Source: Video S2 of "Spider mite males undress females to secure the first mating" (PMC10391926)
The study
The authors observe Tetranychus urticae (green form) females during their final moult to adult, either guarded by one male or left alone, and compare behaviour and ecdysis in the two treatments. Before the moult, the female is a quiescent deutonymph (teleiochrysalis). For about the last 2 h she looks silvery, because the old skin (exuvia) separates from the new one and air fills the gap. The start of ecdysis is defined as cracking of the exuvia, seen as a cross-line in the middle of her back.

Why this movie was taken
It documents the guarded treatment, one female with one male and no rivals, on a bean leaf disc (1 cm across) at about 23 °C. It is a single colour view with no fluorescent marker; the paper says a Leica DMS1000 digital microscope was used for the videos. No clock or scale bar is visible in the supplied frames; playback speed is not stated, and many frames are repeats.

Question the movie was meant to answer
What do the guarding male and the female each do around her moult, and how does the exuvia come off?

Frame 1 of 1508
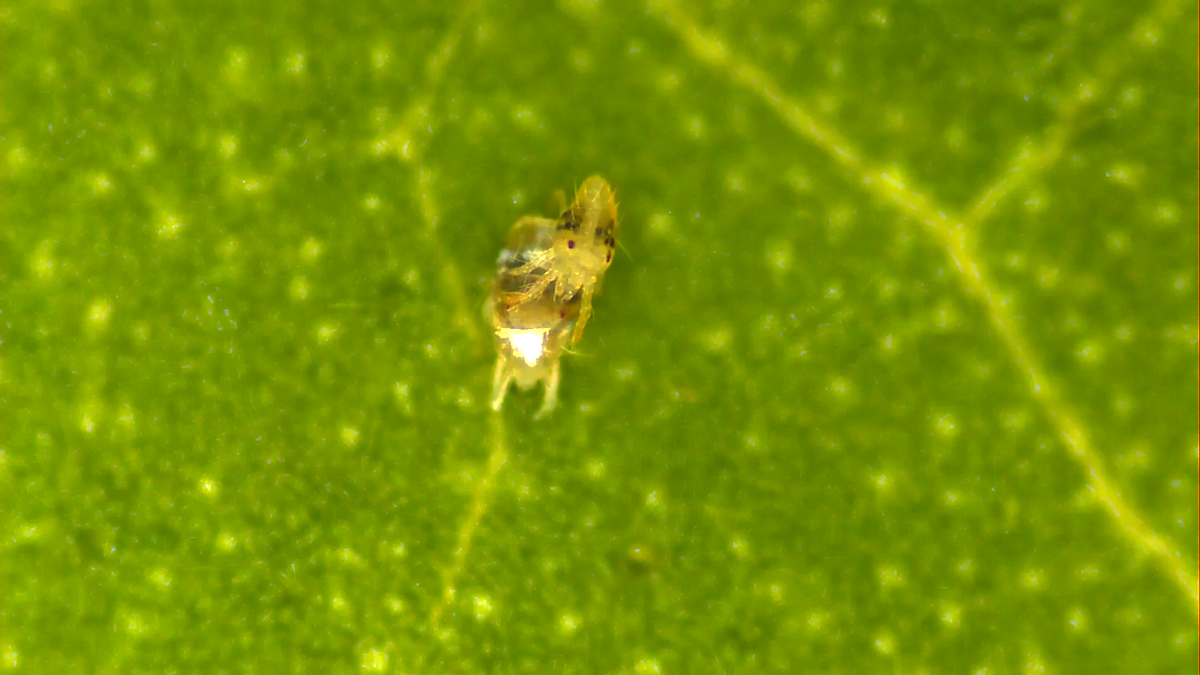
A female spider mite is in her final moult with a guarding male mounted over her hind body, and her old skin has probably already split across the back. Inside that skin the adult cuticle has been laid down, and air between the two layers scatters light, which makes the loose skin look silvery. A brilliant patch fills the front and ends in a straight edge just ahead of her red eyes, and the forelegs in front of it are pale and apparently empty. Behind that edge her eyes, shoulders and dark mid-back look smooth and unsilvered, and then a crumpled silvery sheet crosses her hind back, with a pale, baggy film behind it. A front cap and a slipping rear skin, with bare new cuticle between them, fit best. In the study's other guarded female the whole back is silvery until such a gap opens. Old skin lying flat without air could look similar, and his legs cover part of the site.

The smaller male, with his tapered hind body, faces the same way as she does and rests his front legs across her mid-back.

The first male's sperm takes precedence in this species (PMC11255374), so a male gains by being present when she emerges. With no rivals here, the test is whether he merely waits or interacts with the moult, and how much of the shedding she does herself.

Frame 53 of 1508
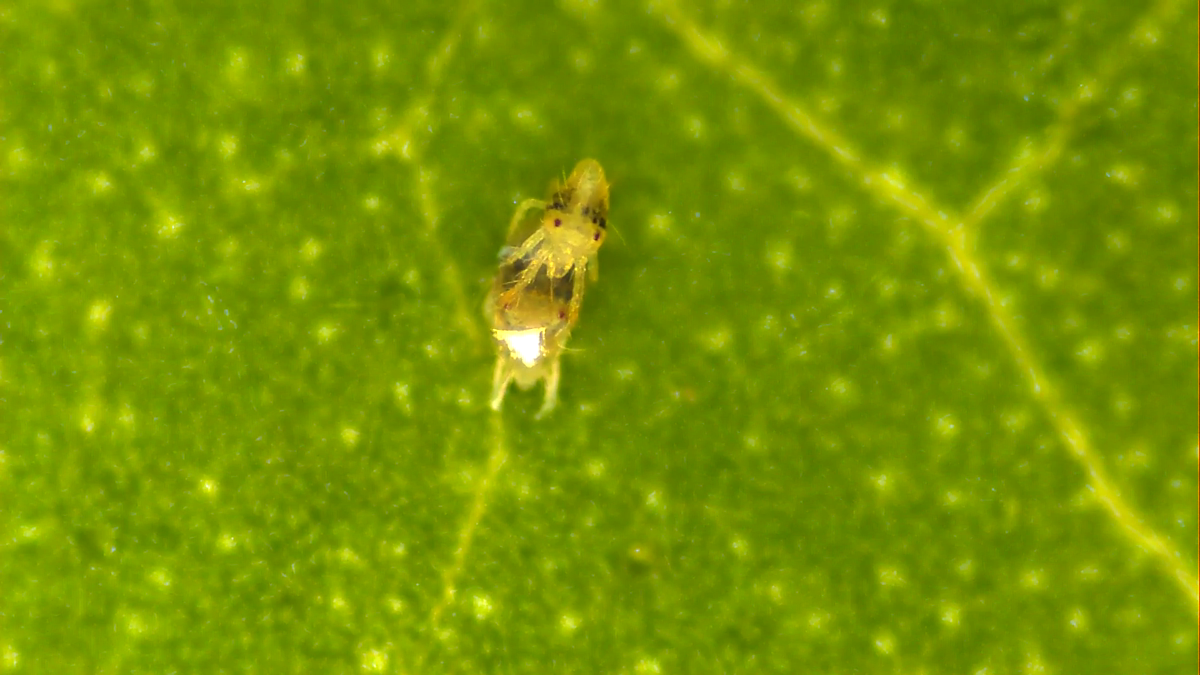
The guarding male adjusts his hold while the female stays put, as expected of an animal whose legs are still sheathed in old skin. He backs up slightly, mostly early in the interval, then swings from an oblique perch to lie nearly along her midline. His front legs now spread forward over her mid-back, and one leg arches around the side of her hind body. This looks like active repositioning rather than passive riding, because her pale forelegs and white front patch hold their place on the leaf. Touch or chemical cues from her cuticle may guide him, but the movie cannot show that.

Her moult shows no clear progress. Both red eyes are now visible just behind the straight rear edge of the front air patch, and more of the smooth, unsilvered back between them and the male comes into view, which supports a split that is already open. The crumpled silvery sheet on her hind back is less visible mainly because he covers it, so I would not read that as slippage. Nothing yet shows him pulling at the exuvia.

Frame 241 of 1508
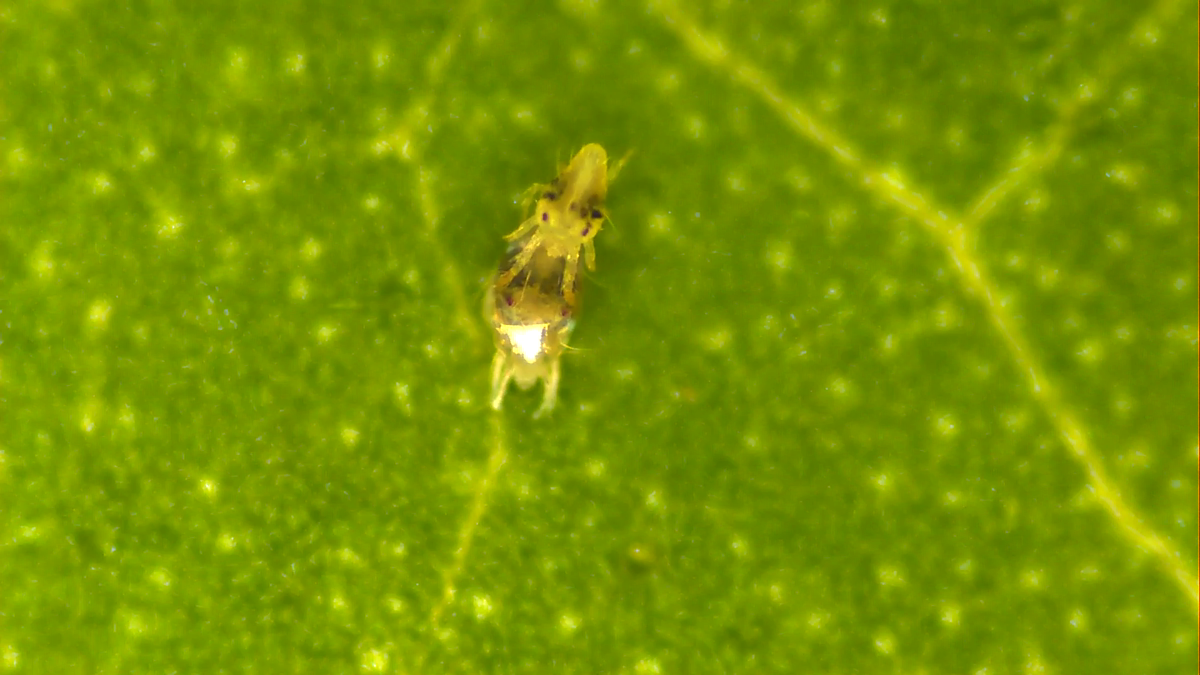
The guarding male backs along the female and uncovers more of her smooth mid-back, which makes an already open split in her skin more convincing. Dark, unsilvered back now lies broadly exposed between her eyes and his mouthparts, and for part of the interval a bright, crumpled edge crosses her back right under his mouthparts. That edge is probably the torn front margin of the rear exuvia, though folds of air-filled skin further back could look alike. Early on he also lifts a front leg off her flank and sets it down again more than once, which could be tapping or simply a search for a hold. By the end his hind body is more extended, a hind leg reaches out behind, and the bright edge is hidden beneath him.

The female moves very little. Her eyes shift toward her tail by only a few hundredths of the distance between them, and the rear edge of the air pocket retreats about as little, while the pale forelegs keep their grip on the leaf. A slight withdrawal inside the front cap is possible, but too small to rest much on. No piece of exuvia comes away, so active help with shedding remains unproven.

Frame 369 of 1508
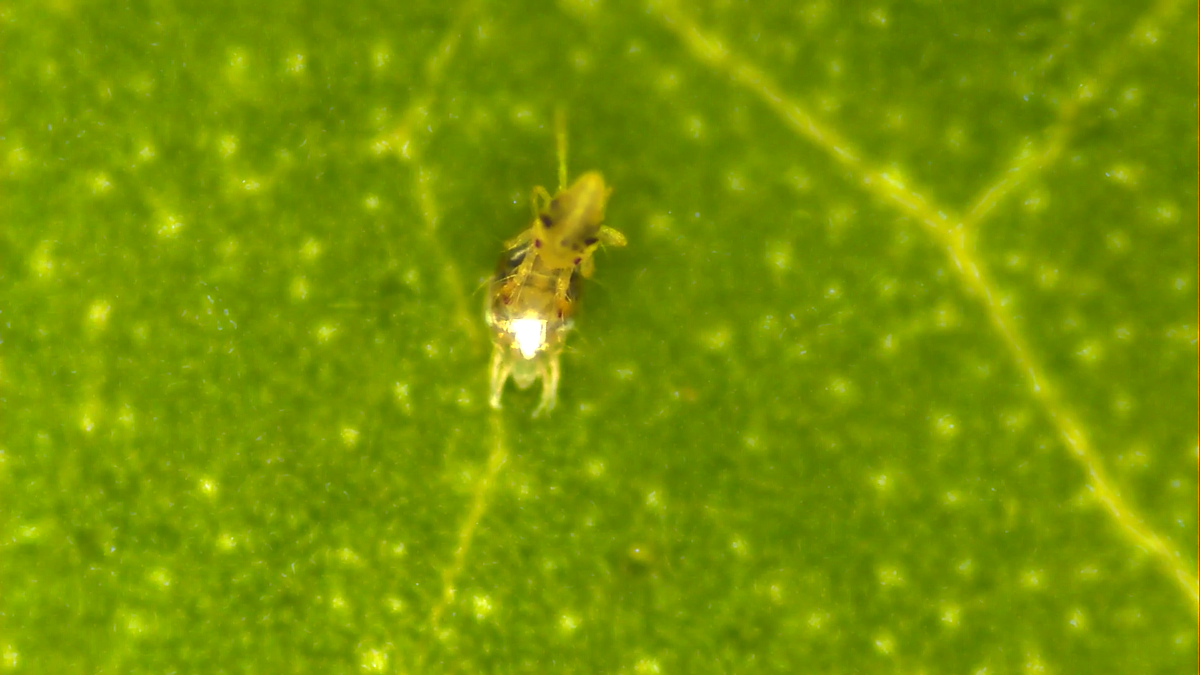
The guarding male shifts from holding still to moving forward along the female, while the air under the front of her old skin spreads. At first he mostly moves his hind legs: one on one side is drawn in and stretched out again, then a leg on the other side reaches far behind him. His head and body then advance over her mid-back, mainly late in the interval. The long rear leg may brace him against the leaf or help push him forward, but its contact is not visible.

The female's pale forelegs stay planted. Her brilliant air pocket grows by about two-fifths and extends toward her tail, although her eyes barely move, so this looks like the air gap spreading or changing shape rather than a retreat of her body. Pale transverse lines also appear on her mid-back between his front legs. They lie on cuticle that already looked smooth and bare, so they are more likely a fold between her front and hind body than a fresh crack. A silvery strip shows along one hind flank beside his leg, probably loose rear skin. His advance keeps him over that skin, yet I see no exuvia being pulled.

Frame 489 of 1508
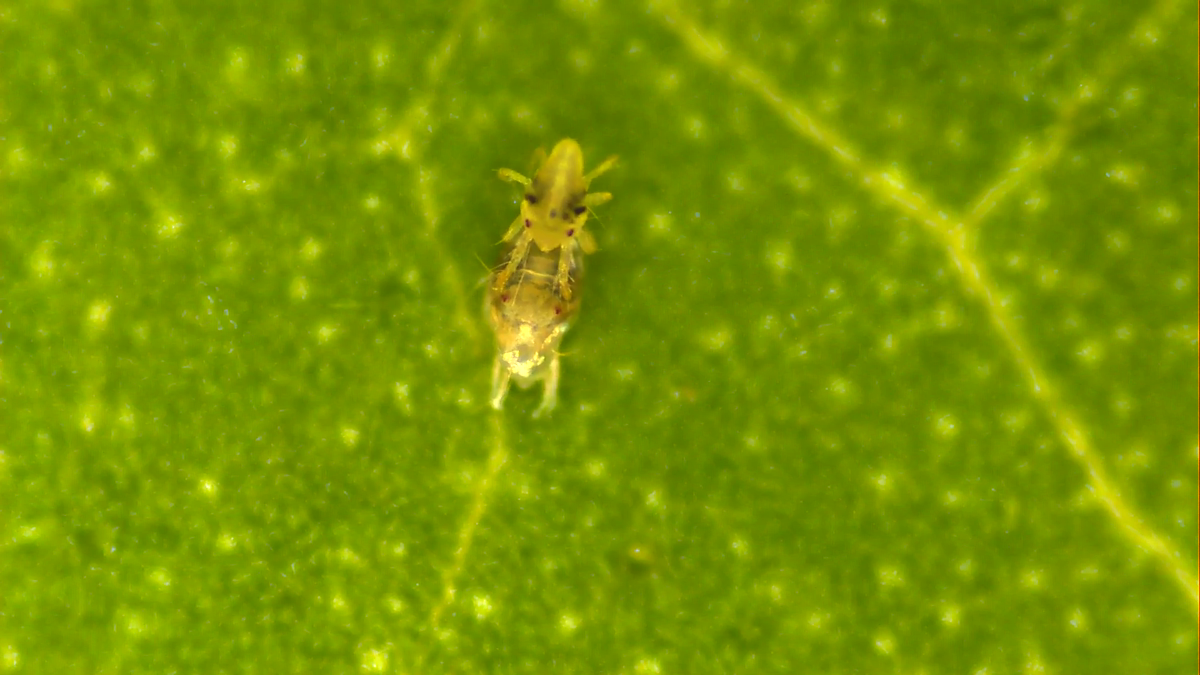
The air layer at the front of the female's old skin is breaking up, which suggests that her new body is again pressing against it. The brilliant patch shrinks steadily from its rear edge, then splits into dull flecks near the front tip, leaving tan body in front of her eyes. The eyes drift only very slightly tailward and the pale forelegs stay put, so her front end probably swelled or the skin settled onto it; returning fluid or a changed reflection angle could look similar. The spread of air I inferred last time was therefore not lasting.

A thin pale line across her mid-back becomes sharper and persists at a constant distance behind her eyes. Ecdysis does start with a cross-line in this region, but no gap opens at this line and it lies on back that already looked bare, so it is more likely the furrow between her front and hind body, sharpened as she flexes.

The male backs off slightly, mostly late, swings onto her midline and draws in his long rear leg. His front legs now flank the line, but he removes no skin.

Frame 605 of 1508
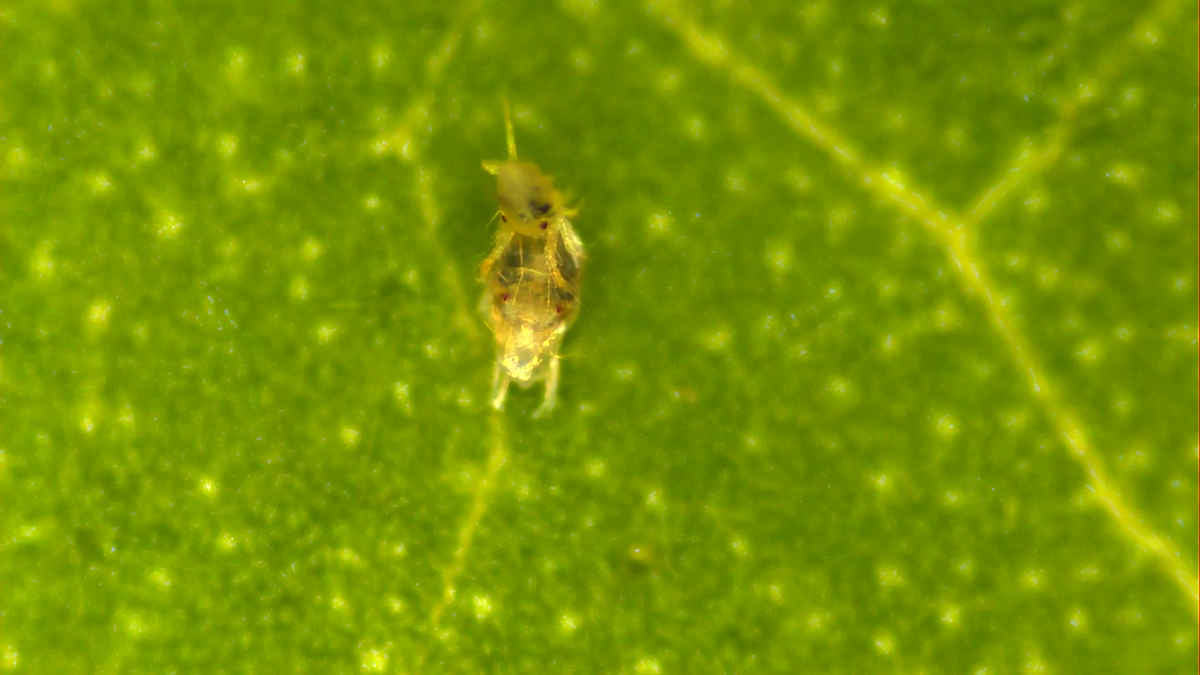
The female's rear skin begins to gather along one hind flank, a sign that it is slipping rather than lying still. A silvery strip appears there beside the male's leg about halfway through and grows brighter, as air-filled cuticle would when it bunches. It could also be skin that was there all along and is now better exposed.

Her front air gap hardly recovers. The dull flecks spread a little toward her eyes without becoming brilliant again, while her eyes creep slightly tailward and her pale forelegs stay planted. The collapse of the bright patch has therefore lasted through this interval, and small movements inside the front cap, or a slight tilt, would explain the flecks. The mid-back line persists at the same distance behind her eyes with no widening, as expected of a body furrow rather than an opening crack.

The male keeps his front legs on either side of that line while he changes posture behind. He first spreads his hind legs, then stretches one straight back as his hind body foreshortens strongly, mostly late. He has probably lifted or curled it, perhaps bracing on that leg. Mating males bend the hind body (PMC11255374), but he is still on her back, so this is not evidence of copulation. No skin is pulled off.

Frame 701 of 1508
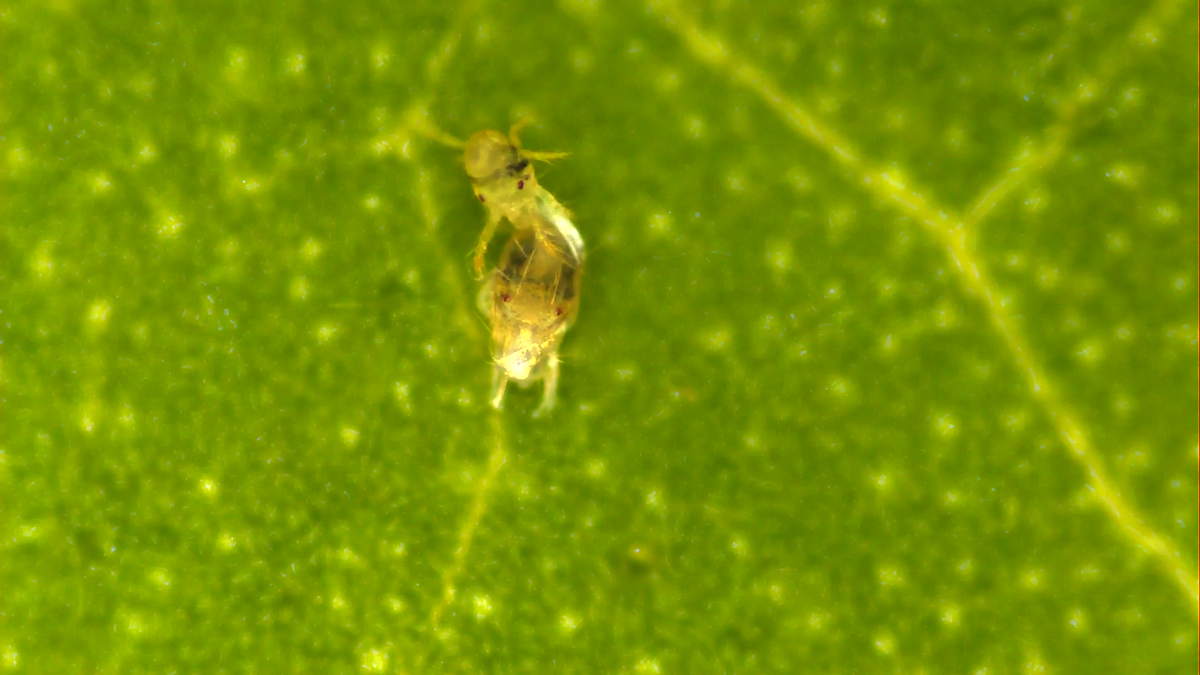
The female's rear exuvia is probably slipping tailward now, as the guarding male works backward off her hind end, the first good hint that he pulls on it. He waves or repositions his hind legs, then spreads them behind him. His head retreats toward and past her tail end, mostly late, and he swings to one side with a front leg still over her silvery flank. That stance would suit pulling.

The silvery strip on that flank widens steadily, before his largest retreat, into a bright, crumpled sheet reaching toward his mouthparts. The back beside it is smooth, dark and unsilvered, with fine setae lying along it, as bare adult cuticle would be. His uncovering of her back also exposes more of the sheet, and the grip itself is not visible, so she could be loosening it alone.

Her eyes and pale forelegs barely move, placing the change in her hind half. A slanting edge with splayed setae becomes visible across the front skin, probably the torn margin of the front cap. The sharp mid-back line fades early without any gap opening where it lay, which fits a body furrow smoothing out rather than the crack.

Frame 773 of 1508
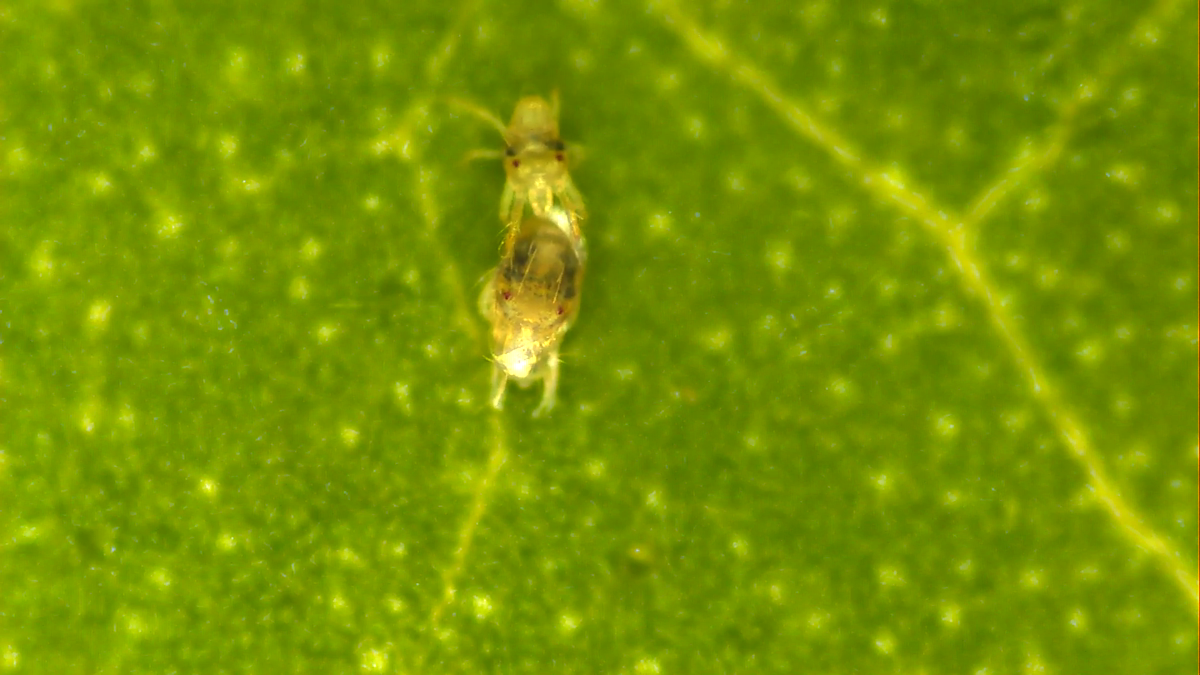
The guarding male has now settled squarely behind the female, a posture that strengthens the case that he works on her rear exuvia. He swings quickly from his oblique stance onto her midline and backs further off early on. Afterwards he mostly holds station, swaying a little and resetting his front legs until one lies along each side of her hind end. His hind body, rounded at first, gradually extends and tapers again, perhaps as he braces.

As he clears her back, her dark, rounded hind body comes into view. The silvery sheet becomes less extensive along her flank and ends as a crumpled patch between her tail end and his mouthparts. The loosened skin is probably bunching tailward, although his changed position and altered reflection could contribute. Her eyes, front air pocket and pale forelegs stay put, so the front half is not yet being shed. I still cannot see him grip the skin, and no piece comes free; her own body movements could also be loosening it.

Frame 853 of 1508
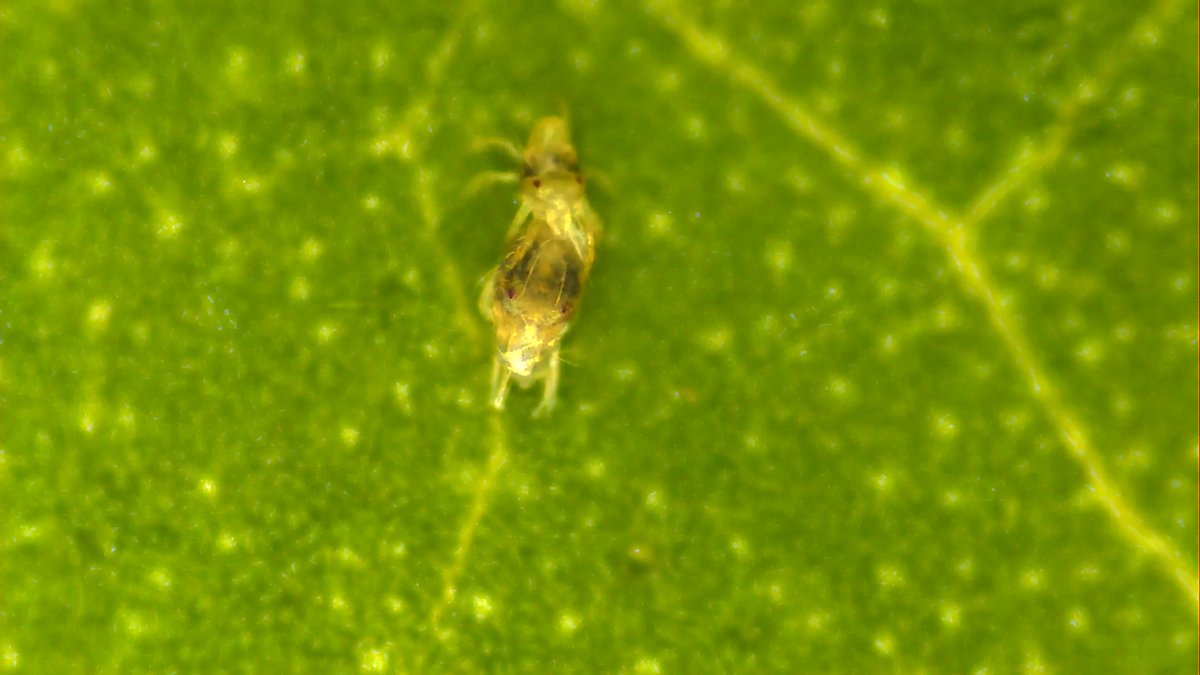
The female's front air gap is closing again, which favours repeated shifting inside the front skin over steady withdrawal. The bright front patch holds at first, then dulls and breaks into flecks around mid-interval, while the male is still nearly stationary and her pale forelegs stay planted. Her eyes shift only slightly. Rhythmic body-fluid pumping is a reasonable guess, but a small tilt of the skin could also change how the air layer reflects.

The male mostly holds station behind her, resetting his hind legs. Only at the end does he quickly advance and swing sideways, bringing his head and front legs back over her hind end. The silvery sleeve that ran from her flank to his mouthparts meanwhile narrows and gathers under his head, leaving her back smooth, so the rear exuvia has probably slipped further off even though no separate piece appears. Her rear outline and that crumpled skin lean the same way as he does, so the two animals may be mechanically coupled there. Pulling remains the simplest reading of this, but his grip is not visible and her own movements could contribute.

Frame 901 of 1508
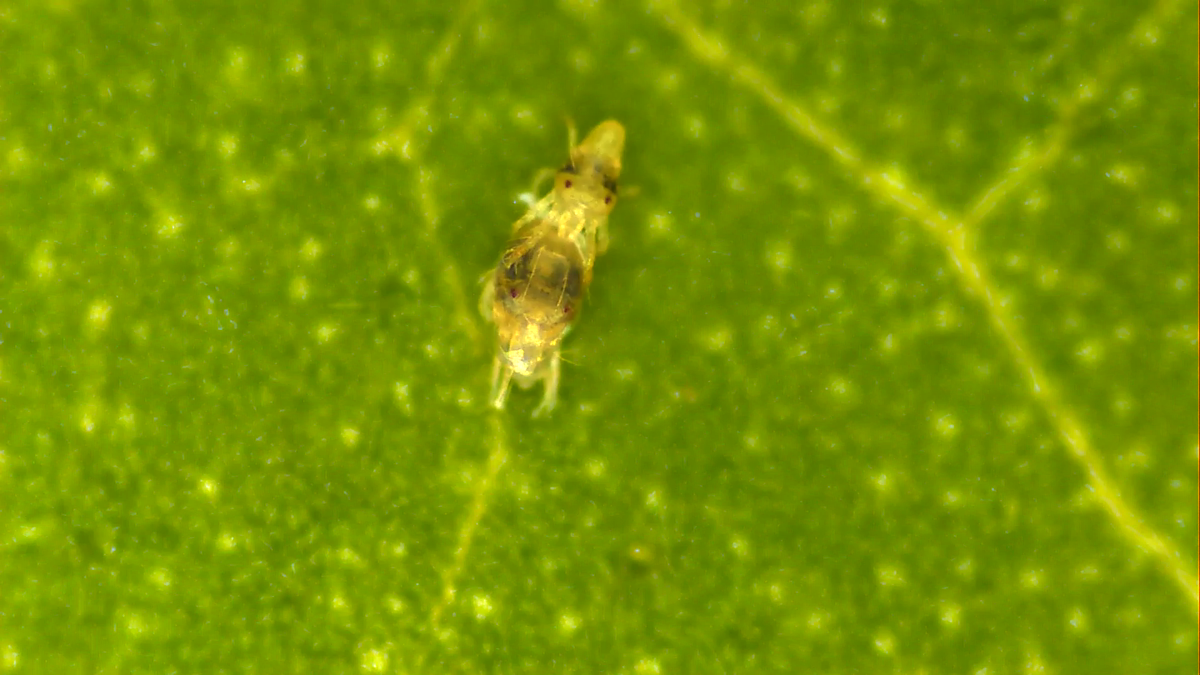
The guarding male levers sideways at the female's tail end as the last bright fold of rear skin leaves her back, the best sign so far that her rear exuvia is coming free. He swings toward one side early, holds nearly still, then swings further at the end, with his head staying at her hind end and his hind body sweeping outward. His outstretched legs on the opposite side draw in or pass out of view.

The silvery streak beside his front leg, on the flank where the skin had gathered, shrinks to almost nothing. On the opposite flank a translucent, whitish tag appears as he first turns, persists while he is still, and stands out as a crumpled white flake after his second swing. Air-filled cuticle dragged beneath him and out on the other side would look like this, though a bright leg segment could contribute. His turning may be pulling or twisting the skin, but I cannot see his mouthparts grip it, and her own contractions could be pushing it off.

Her eyes, forelegs and flecked front air gap barely change, so her front end remains capped. The fine pale lines on her back are mostly setae and shallow folds lying on smooth cuticle.

